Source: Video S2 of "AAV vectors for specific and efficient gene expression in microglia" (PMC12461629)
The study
The authors design adeno-associated virus (AAV) vectors meant to express genes in microglia, the resident immune cells of the brain. The vectors combine a mouse Iba1 promoter with microRNA target sequences intended to suppress expression in other cells. The authors inject them into mouse brain and test whether they can be used for live imaging.

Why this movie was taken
Signals from a calcium sensor mix shape and calcium changes, so the authors expressed plain GFP (shown in greyscale), which marks cell shape rather than calcium. Wild-type C57BL/6J mice received AAV in the motor cortex; acute coronal slices (250-300 µm) were cut 3-4 weeks later and kept in artificial cerebrospinal fluid at room temperature. This is a basal recording, with no ATP added. Single panel, one confocal focal plane (spinning disk), so parts of a cell above or below the plane are not seen. One image every 2 s, 301 frames, about 10 min; drift was corrected. Scale bar 10 µm. No clock is visible in the frames seen.

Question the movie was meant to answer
What do the shape and position of GFP-labelled microglial processes do over time in an unstimulated slice, as seen in one focal plane?

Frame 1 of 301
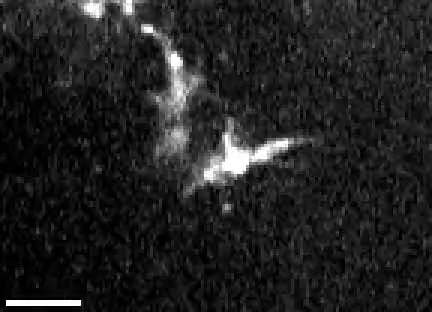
Microglia, the brain's resident immune cells, patrol cortical tissue with branched processes. In other work on intact brain and slices, these processes extend and retract over minutes, driven by actin remodelling, while the soma mostly stays put. ATP from injured cells attracts process tips through P2Y12 receptors, and the resting K+ channel THIK-1 supports branching and surveillance. Here no ATP is added, so the movie probes spontaneous motility, although slicing itself releases damage signals and room temperature probably slows movement. GFP from the Iba1-promoter, microRNA-regulated AAV fills the cytoplasm, so its signal reports where cell volume lies in the plane, not calcium.

At the start, the labelled cell or cells already have branched arms. A thick, bright junction about 3 µm wide sends out one long tapering arm, a shorter opposite arm and a thin side branch. That width is small for a microglial soma, so it is probably a branch node or the edge of a cell body. Nearby, a thinner process with bright swellings runs from brighter cell parts at the field edge and ends in diffuse, faint branches, probably lying partly outside the plane. An isolated spot beside the junction may be a process crossing the plane. One frame cannot show which arms are moving, or whether both structures belong to one cell.

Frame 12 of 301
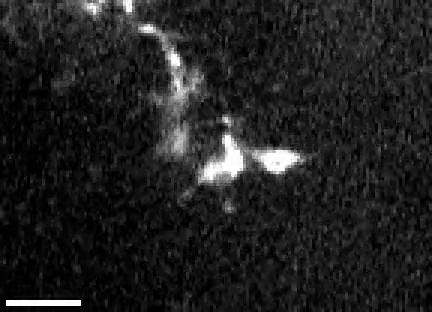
The microglial cell is already remodelling its longest arm without added ATP, changing the arm's shape within 22 s while the neighbouring parts largely hold. The arm first loses its fine tip and its link to the junction thins. Its outer part then swings from a slanted course toward the side, and over the last 10 s or so fills out from a rod under 2 µm wide into a pointed lobe about 3 µm wide. The lobe ends about as far out as the original arm, so this is reshaping more than net growth. A faint second branch, about 7 µm long, shows beneath the arm for only a few seconds, at about 6-8 s, so further branches probably lie just outside the plane.

Branched actin assembly and cytoplasm flowing into the tip probably drive the spreading, although tilting of a thicker part into the focal plane would look similar. A dim neck suggests the lobe stays connected. The junction also becomes more angular as its bulk shifts toward the opposite arm. The side branch gains a small terminal knob but no clear net length, and the neighbouring beaded process barely moves, so the motility is local rather than slice drift.

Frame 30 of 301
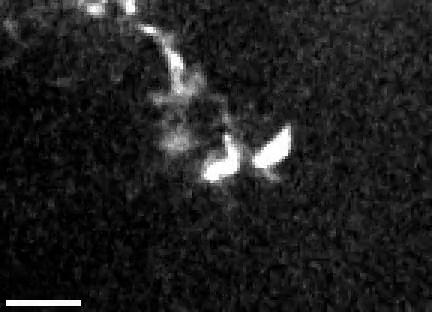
The microglial cell keeps reworking the same arm, now turning its terminal lobe without clearly extending its reach. Over 36 s the lobe fans out, bulks up, then narrows into a blade of similar length (about 7 µm), angled toward the side branch's direction. A distinct neck ties lobe to junction partway through, strengthening the case that they are connected; its later disappearance more likely reflects thinning or leaving the plane than severing.

The lobe also grows a short lower spur that persists, and for about 6 s carries a hair-thin extension, up to roughly 4 µm long, at its leading corner. This extension turns from outward to the side as the blade turns, shortens and is gone by the end. In other work, microglia sample nearby tissue with fast actin-based filopodia, and this may be one, although its end could be retraction or departure from the plane. Branched actin probably drives the broader spreading.

Meanwhile, the side branch's knob and the opposite arm's fine tip fade, while the beaded process stays anchored. The cell thus probably redistributes its fine processes locally, with no sustained attraction yet evident.

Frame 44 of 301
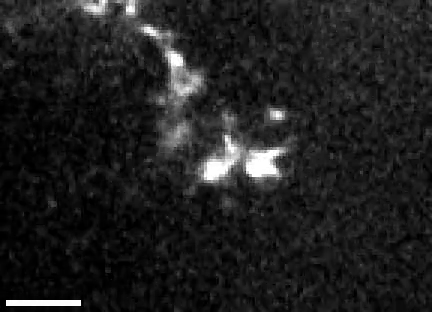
The microglial cell pulls its terminal lobe in and then sends it out again in a new shape, a full reversal within 28 s. Over the first 10 s or so the blade shortens from about 7 µm to a compact lump about 4 µm across and shifts toward the junction. From this lump, an upper corner sharpens into a pointed projection while a blunter lower one forms, leaving a two-pronged end. GFP stays bright throughout, so the cytoplasm was probably gathered in and redeployed, perhaps by actomyosin contraction followed by new actin protrusion. The lobe is too bright for the display to show whether its total volume in the plane changed, so tilting through the plane could contribute.

A separate spot appears about 5 µm beyond the lobe, near the blade's former tip, and brightens over some 10 s. It is probably a process tip entering the plane, but its parent branch is unseen.

The junction and beaded process stay anchored while their faint twigs flicker, so remodelling remains concentrated at this arm's end, without sustained outward growth.

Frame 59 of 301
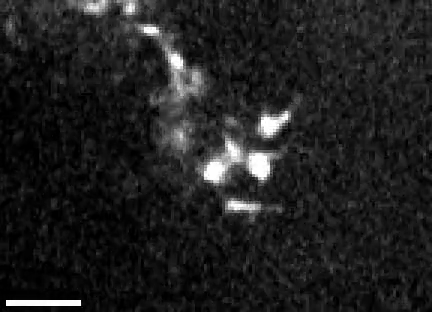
The microglial cell now shifts its activity from one arm to several places: the terminal lobe withdraws while two segments beside it grow, so remodelling is no longer concentrated at that arm's end. Within 6 s the separate spot lengthens into a rod. Its base then thickens and its outer end tapers and swings outward, reaching about 7 µm if its faint tip is included. On the junction's other side, the isolated spot seen at the start, which had nearly vanished, brightens again at the same site. It becomes a short rod that reorients and lengthens to about 5 µm, with a fainter thread ahead of it. Its near end stays put, so it is probably a process crossing the plane at a fixed point while its free end moves.

Meanwhile the lobe loses its lower prong and rounds up to 3-4 µm, and the opposite arm loses a briefly visible fine tip. A dim bridge again links lobe and junction, supporting their connection.

Actin protrusion at the new tips and actomyosin retraction in the lobe could explain this, perhaps with cytoplasm shared between branches. However, neither new segment has a visible parent, so processes sliding or tilting into the plane remain possible. The anchored beaded process argues against a whole-slice focus shift.

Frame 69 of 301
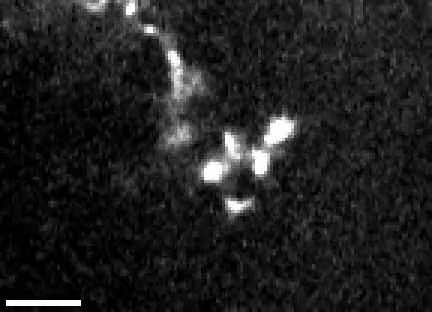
The microglial cell now appears to feed its terminal lobe into the outer segment, so the earlier separate spot was probably this arm's own outer end. Within 4 s a thin neck joins the two, giving the segment the visible parent it lacked. Over the following 16 s the lobe narrows from about 3 to just over 2 µm, while the segment loses its fine tip and fills into a blunt club about 3 µm wide. Cytoplasm probably flows outward through the neck, pushed by contraction or drawn into actin-driven swelling, although tilting of the arm through the plane could mimic this transfer.

The segment across the junction goes the other way: its leading thread disappears and its body shortens from about 5 to 4 µm and bows. A hair-thin thread, perhaps a filopodium, briefly points away from its other end. The junction's bulk and the beaded process hold their places, so growth and retraction still run side by side, without a shared direction.

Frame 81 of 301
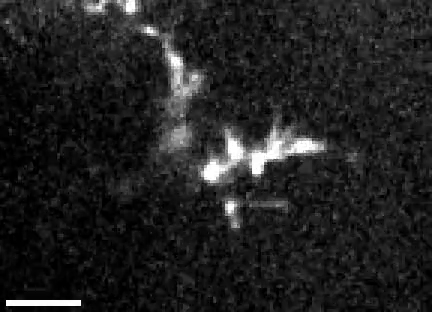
The microglial cell now consolidates its long arm and then splits the end in two, sending one new branch outward. Over about 16 s the thin neck thickens until lobe and club form one continuous trunk, which strengthens the idea that the outer segment belonged to this arm. The club then narrows to an upward spike, and a side branch appears beside it. This branch is about 7 µm long 4 s later, while the spike dims into a fan of fine projections. The branch tip advances roughly 3 µm in those 4 s. In other work, even processes directed to damage in mouse cortex move at about 1.6-2.6 µm/min (PMC6513965), so an existing branch probably swung into the plane, perhaps with actin-driven growth.

Across the junction, the short segment shrinks to a compact spot bearing two threads. One turns sideways and lengthens from about 5 to 7 µm in the last few seconds, and is probably a filopodium; the other extends, then shortens and thickens. With the junction and beaded process still anchored, tips are diverging rather than converging on a shared target.

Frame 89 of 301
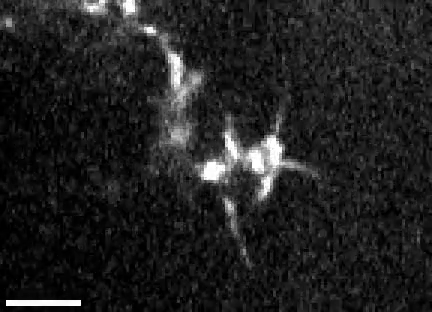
The microglial cell appears to swing its new branch like a hinge rather than grow it, supporting the earlier idea that an existing process rotated into view. In 6 s the branch bends from outward-pointing to roughly perpendicular, its tip sweeping about 9 µm, far too fast for elongation by actin assembly alone. It nearly vanishes, then reappears 7-8 µm long from the bend and angled back under the arm, so it has turned much more than it has shortened. Actomyosin forces at its base probably turn it, though a second branch replacing the first is possible.

From the bend, two hair-thin threads emerge, one outward and one sideways. They are probably filopodia sampling new directions as the thicker branch folds back. The outward one repeatedly shortens and re-forms at about 5 µm.

Across the junction, the compact spot loses its lateral thread, then becomes a slender process about 10 µm long within 10 s, probably partly by tilting into the plane. The junction's bulk and the beaded process stay anchored, so the cell is redirecting its fine processes without a common target.

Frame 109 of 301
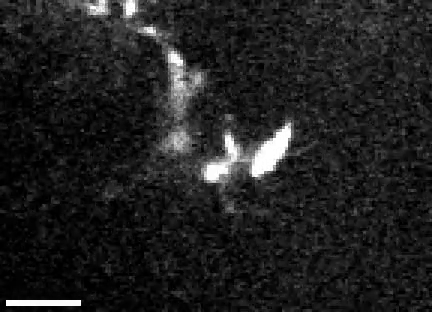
The microglial cell now gathers its branched arm end into one thick lobe and then redeploys it as a blade, repeating the withdraw-and-reshape cycle seen earlier. The folded branch is gone within 6 s, and over the next 14 s or so the outward and sideways threads shorten as the arm end fills into a broad, two-footed arch. By 34 s the arch becomes a spindle, which then narrows and steepens into a blade about 9 µm long, with only a faint thread beside it.

Actomyosin contraction probably pulls the branches in before actin reshapes the lobe. Such thin threads hold little cytoplasm, so the lobe's greater brightness and bulk probably also come from flow along the arm or from parts tilting into the plane.

Across the junction, the slender process swings toward the arm, then dwindles to a faint spot, by retracting or leaving the plane. The junction, side branch and beaded process largely hold, so remodelling stays local and without lasting outward growth.

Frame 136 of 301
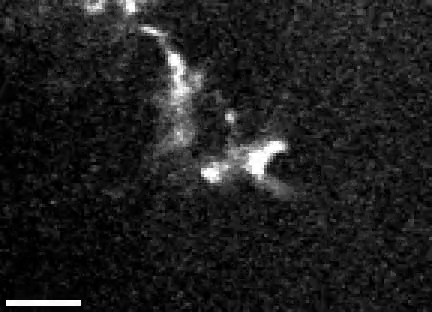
The microglial cell runs another extend, gather and branch cycle at its long arm, without lasting gain in reach. The blade first narrows and sharpens over 8 s, then bends near its tip by 18 s, turning the outer 3 µm or so outward while its length stays near 10 µm. Before the bulk is drawn in, at about 20-26 s, a faint thread roughly 8 µm long already runs from the arm's lower side. By 28 s the arm has drawn back into a lobe about 6 µm long beside the junction. Dim projections spread from the lobe, and the end resolves into a fork: a bright upper prong and a fainter lower branch about 5 µm long, in the thread's former direction. Actomyosin contraction probably gathers the arm before actin rebuilds its tips; the lower branch's diffuse look suggests that it lies partly outside the plane.

The side branch, whose shaft was steady until now, loses its shaft signal while its terminal knob brightens, probably because the shaft thins or tilts away as cytoplasm collects in the tip. The junction's bulk becomes more compact, and the spot across from it vanishes. The beaded process stays anchored, so remodelling now includes the junction's own branches but remains local to this part of the cell.

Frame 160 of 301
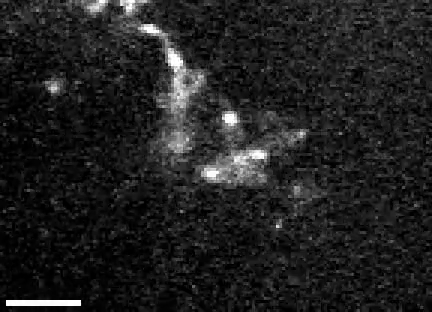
The microglial cell disperses the bulky fork at its long arm into a thinner trunk with several faint branches. Over the first 16 s or so the upper prong shortens and the lobe draws toward the junction. By 32 s they form one slender trunk almost 10 µm long, again supporting their continuity. The lower branch briefly sharpens, then fades, leaving a dim, broad patch under the trunk: perhaps a thin actin-driven sheet, or the branch folded back and out of focus. Faint segments beyond the trunk reposition, and one ends about 3 µm past the former prong. Cytoplasm probably spreads into these finer branches, although tilting out of the plane could also dim the lobe.

The side branch's knob swells to about 2 µm and brightens while its dim shaft returns, so its tip may be filling from the junction. A faint thread from the knob toward the anchored beaded process hints that both belong to one cell. A separate spot, over 15 µm beyond the beaded process, appears and persists, probably another process entering the plane.

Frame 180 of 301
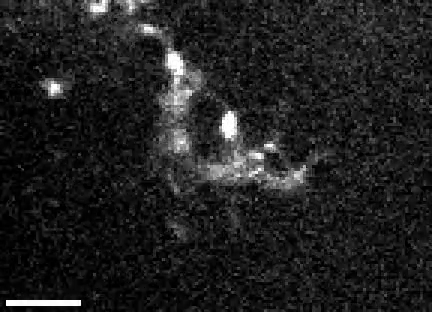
The microglial cell now redirects its long arm, dropping the slender upper trunk and building up the lower branch. Within 6 s the trunk's outer part breaks into faint crossing threads, leaving a short upper prong. The lower branch then becomes visibly joined to the junction and fills unevenly, and by 40 s it is a roughly 6 µm limb with an upturned tip and a faint thread ahead. Partway through, a hair-thin segment about 5 µm long appears well beyond it and has almost gone 2 s later, probably a filopodium passing through the plane. The junction's bright opposite end dims steadily while both the limb and the side branch's knob brighten, so cytoplasm may be moving into them, although tilting of the branches could contribute.

The knob lengthens from about 2 to 4 µm toward the junction while its outer end stays put. Its shaft is therefore thickening or rotating into the plane, not advancing. Faint segments also appear beyond the beaded process, one persisting for about 20 s, and the isolated process farther out brightens and broadens to about 3 µm, so fine remodelling now includes the surroundings of this otherwise anchored process.

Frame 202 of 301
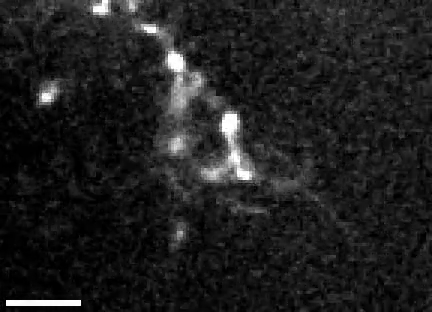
The microglial cell briefly extends its new limb, then withdraws most of it and leaves a compact three-way branch node. Within 8 s the limb's end gathers into a bright knob, which turns upward as a short rod. By 22 s the limb is a tapered blade pointing outward. Its tip shifts several micrometres in about 8 s, too fast for actin growth alone, so swinging or tilting into the plane probably contributes. The blade then shortens and dims, leaving faint threads, one reaching farther out. Actomyosin probably pulls the bulk back while filopodia remain.

Meanwhile the side branch's shaft brightens until knob and junction form one continuous stalk with two short feet. This slender form favours a branch node over the cell-body edge suggested earlier. A hair-thin process beneath the junction lengthens to about 8 µm, then gives way to a more sideways segment, by pivoting or replacement. A faint bridge from the knob toward the anchored beaded process strengthens the case for one cell.

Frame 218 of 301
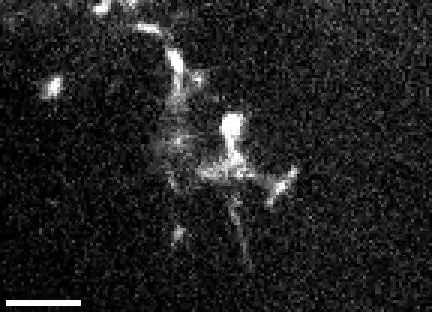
The microglial cell rebuilds the limb it had just withdrawn and ends it in a T-shaped crosspiece, showing that the pullback was temporary. A diffuse limb re-forms outward from the node within 6 s, and by 10 s its end gathers into a knob with a long, faint thread. The knob then forks, folds into a single tip and by 26 s opens into a thin arc about 14 µm long, which 6 s later is a thicker crosspiece of about 6 µm. Actin-driven filopodia probably probe from the tip before cytoplasm gathers back at its base, but changes this fast must also involve swinging or tilting through the plane.

Below the node, the sideways segment gives way to a downward thread that reaches about 10 µm, gaining some 4 µm in the last 6 s, again too fast for growth alone.

The side branch's knob widens to about 3 µm and its stalk brightens. Of the node's two feet, only the one at the base of the limb dims; the opposite one keeps its signal. Cytoplasm may therefore be moving from that foot into the limb or the stalk, rather than draining from the whole node. The beaded process stays anchored, and tips still share no direction.

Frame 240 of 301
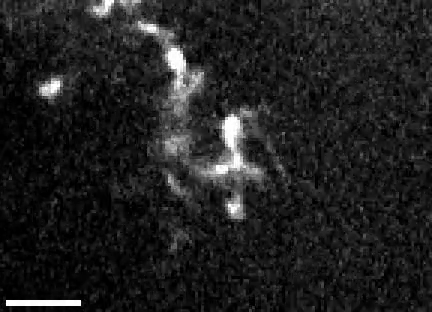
The microglial cell now shifts its fine exploration from the long limb to the side branch's tip, pulling the limb in as a new process arches out. Within 8 s the T-shaped crosspiece collapses into a straight rod reaching about 10 µm from the node. The rod then thins, loses its bright tip and shortens to a stub of about 4 µm over the next 36 s. Actomyosin contraction probably draws it in, although its dimming suggests that part also leaves the plane.

Meanwhile a faint thread leaves the side branch's knob, and separate segments beside it join into an arc that ends as a roughly 10 µm filament. This is probably a filopodium. The knob narrows from about 3 to 2.5 µm, so it may supply membrane and cytoplasm.

The thread below the node shortens, kinks and gathers into a compact knob on a dim stalk, so it is probably a branch of this node. The opposite arm regains brightness near the node, and the beaded process stays anchored.

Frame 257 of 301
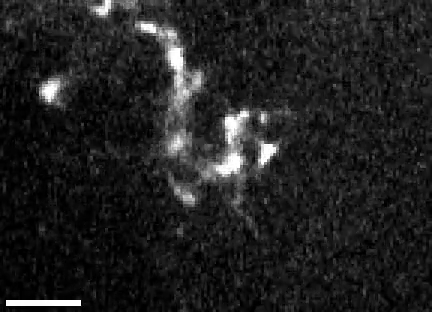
The microglial cell turns the side branch's thin offshoot into a thick new end while the long limb's stub disappears. Over 18 s the arched filament fades and draws back to a faint strand of about 5 µm. A small spot lights up at its end by 22 s, a bridge to the knob is visible at 28 s, and by 34 s the end is a wedge about 3 µm wide. The knob becomes dimmer and more irregular over the same final 12 s, so cytoplasm probably flows from knob to tip, although tilting into the plane could add to the brightening. The offshoot was therefore probably a thin branch able to fill, rather than the simple filopodium suggested earlier.

Below the node, the compact knob disperses into a thread reaching about 11 µm, which swings its tip some 4 µm sideways in the last 6 s, too fast for growth alone. The beaded process stays anchored but looks more continuous, and a thread beyond it gains a bright tip.

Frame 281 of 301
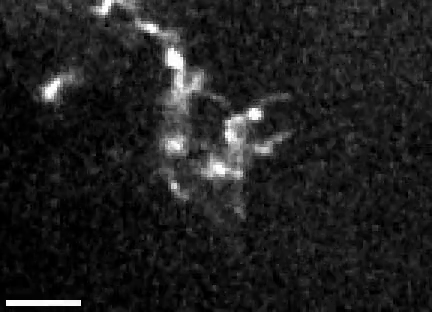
The microglial cell replaces the side branch's swollen new end with two slimmer, outward-pointing processes, so the filling just seen was short-lived. The wedge rounds up within 8 s, dims from about 32 s, and by 48 s is a tapered process about 5 µm long. Meanwhile a spot beside the side branch's knob brightens, joins it as a short arm by 32 s, briefly arches toward the former wedge and ends as a bright bead with a thin thread ahead. Cytoplasm probably moves out of the wedge and along the new arm while actin extends fine tips, although tilting through the plane could contribute. Diffuse signal between wedge and stalk makes the wedge's assumed origin from the knob less certain.

A hair-thin strand now spans most of the gap between the beaded process and the knob, consistent with one cell or with contact between two. The thread below the node bends, briefly joins an arc toward the beaded process, then is left as a short stub.

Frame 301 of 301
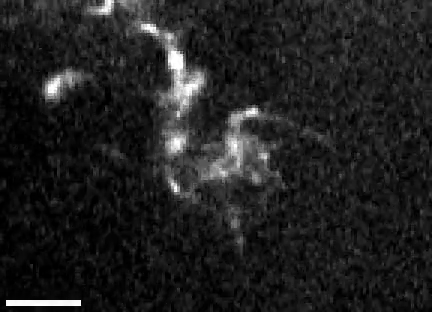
The microglial cell ends the recording still exploring, with one process persisting while thinner ones around it turn over. The bead on the side branch's new arm lengthens into a bright rod that keeps its place, but the thread ahead of it does not. In the last 6 s this thread goes from pointing outward to a faint arc about 10 µm long, its tip displaced by some 8 µm, so swinging, tilting or replacement outweighs growth. The former wedge's process shrinks within 6 s into short-lived threads, then a diffuse patch with small spots.

The node dims and spreads, probably as cytoplasm moves into fine branches or partly out of plane. Below it, the stub noted earlier proves temporary: threads repeatedly change direction and finally reach about 11 µm.

The strand between the beaded process and the knob fades, while a thread from the beaded process's far end now curls toward the node, so contact or a shared cell remains possible but unproven. The isolated process beyond the beaded one is now a curved arm about 5 µm long, roughly twice its length when it first became clear, so slow, lasting change goes on beside the rapid turnover. Anchored parts and undirected tips fit basal surveillance, not a sustained pull toward a target.

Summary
Microglia survey brain tissue with branched processes; in other work, blocking actin polymerization stopped microglial filopodia from extending and retracting (reviewed in PMC7982483). Here cytoplasmic GFP shows one fine-branched region reshaping for 10 min without added ATP, while a neighbouring beaded process holds its course to within about 0.3 µm.

In the first 2 min, the long arm spreads into a lobe, withdraws and re-forms. By about 2 min 40 s, it has joined an outer segment and split. The branches then gather into a blade by 3 min 36 s, and the arm forks by 4 min 30 s. It redirects into a lower limb by about 6 min, largely withdraws by 6 min 42 s and rebuilds with a crosspiece by 7 min 14 s.

Activity then shifts to the side branch: its knob sends out a thin offshoot as the limb shrinks, a wedge fills nearby by 8 min 32 s, and by 10 min a bright rod with a faint thread remains. From about 5 min, an isolated process beyond the beaded one lengthens slowly from about 2.5 to 5 µm. Actin protrusion, actomyosin contraction and cytoplasmic flow probably contribute, alongside tilting through the plane.

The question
Partly. The movie clearly shows that labelled processes change shape and position within seconds to minutes, while the beaded process stays anchored (frames 1, 59, 136, 218 and 301). Motile ends repeatedly spread, fork, gather and re-form, pointing in different directions without sustained convergence. The most active site moves from the long arm (frames 1-136) to include the side branch (frames 218-301).

One plane cannot separate growth and retraction from tilting, so true lengths and speeds remain uncertain, and the brightest lobes are too bright for the display to show their volume. No soma is clearly identified, cell membership is unresolved, and slicing may have stimulated the tissue. The pattern fits basal surveillance but does not prove it.

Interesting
1. Some tips move far faster than usual microglial growth: one sweeps about 9 µm within 6 s (frames 81-84), whereas processes directed to damage in living mouse cortex move at about 1.6-2.6 µm/min (PMC6513965). Threads below the junction also change direction around a spot that keeps its site for most of the recording (frames 1-246). Processes may pivot at their bases. I am confident of the displacement, but only moderately of pivoting. Fast volumetric imaging, with and without actin or myosin II inhibitors, would test this.

2. The side branch's knob brightens and swells as the node's opposite end dims (frames 136-180), as if branches shared a limited pool of cytoplasm. However, the opposite end then recovers while the knob stays bright (frames 180-236), so simple exchange between the two does not explain the whole course. My confidence is low, since tilting could mimic exchange. Photoactivated GFP in one branch, with summed volume measured in 3D, would reveal transfer.

3. The beaded process stays fixed beside highly motile branches, although new threads form at its far end from about frame 170. It may be a mature, microtubule-supported or adhesive branch, or belong to another cell. Its stability is clear; the cause is a guess. Sparse multicolour labelling with 3D reconstruction would settle identity, and imaging microtubules, synapses and vessels could reveal what anchors it.

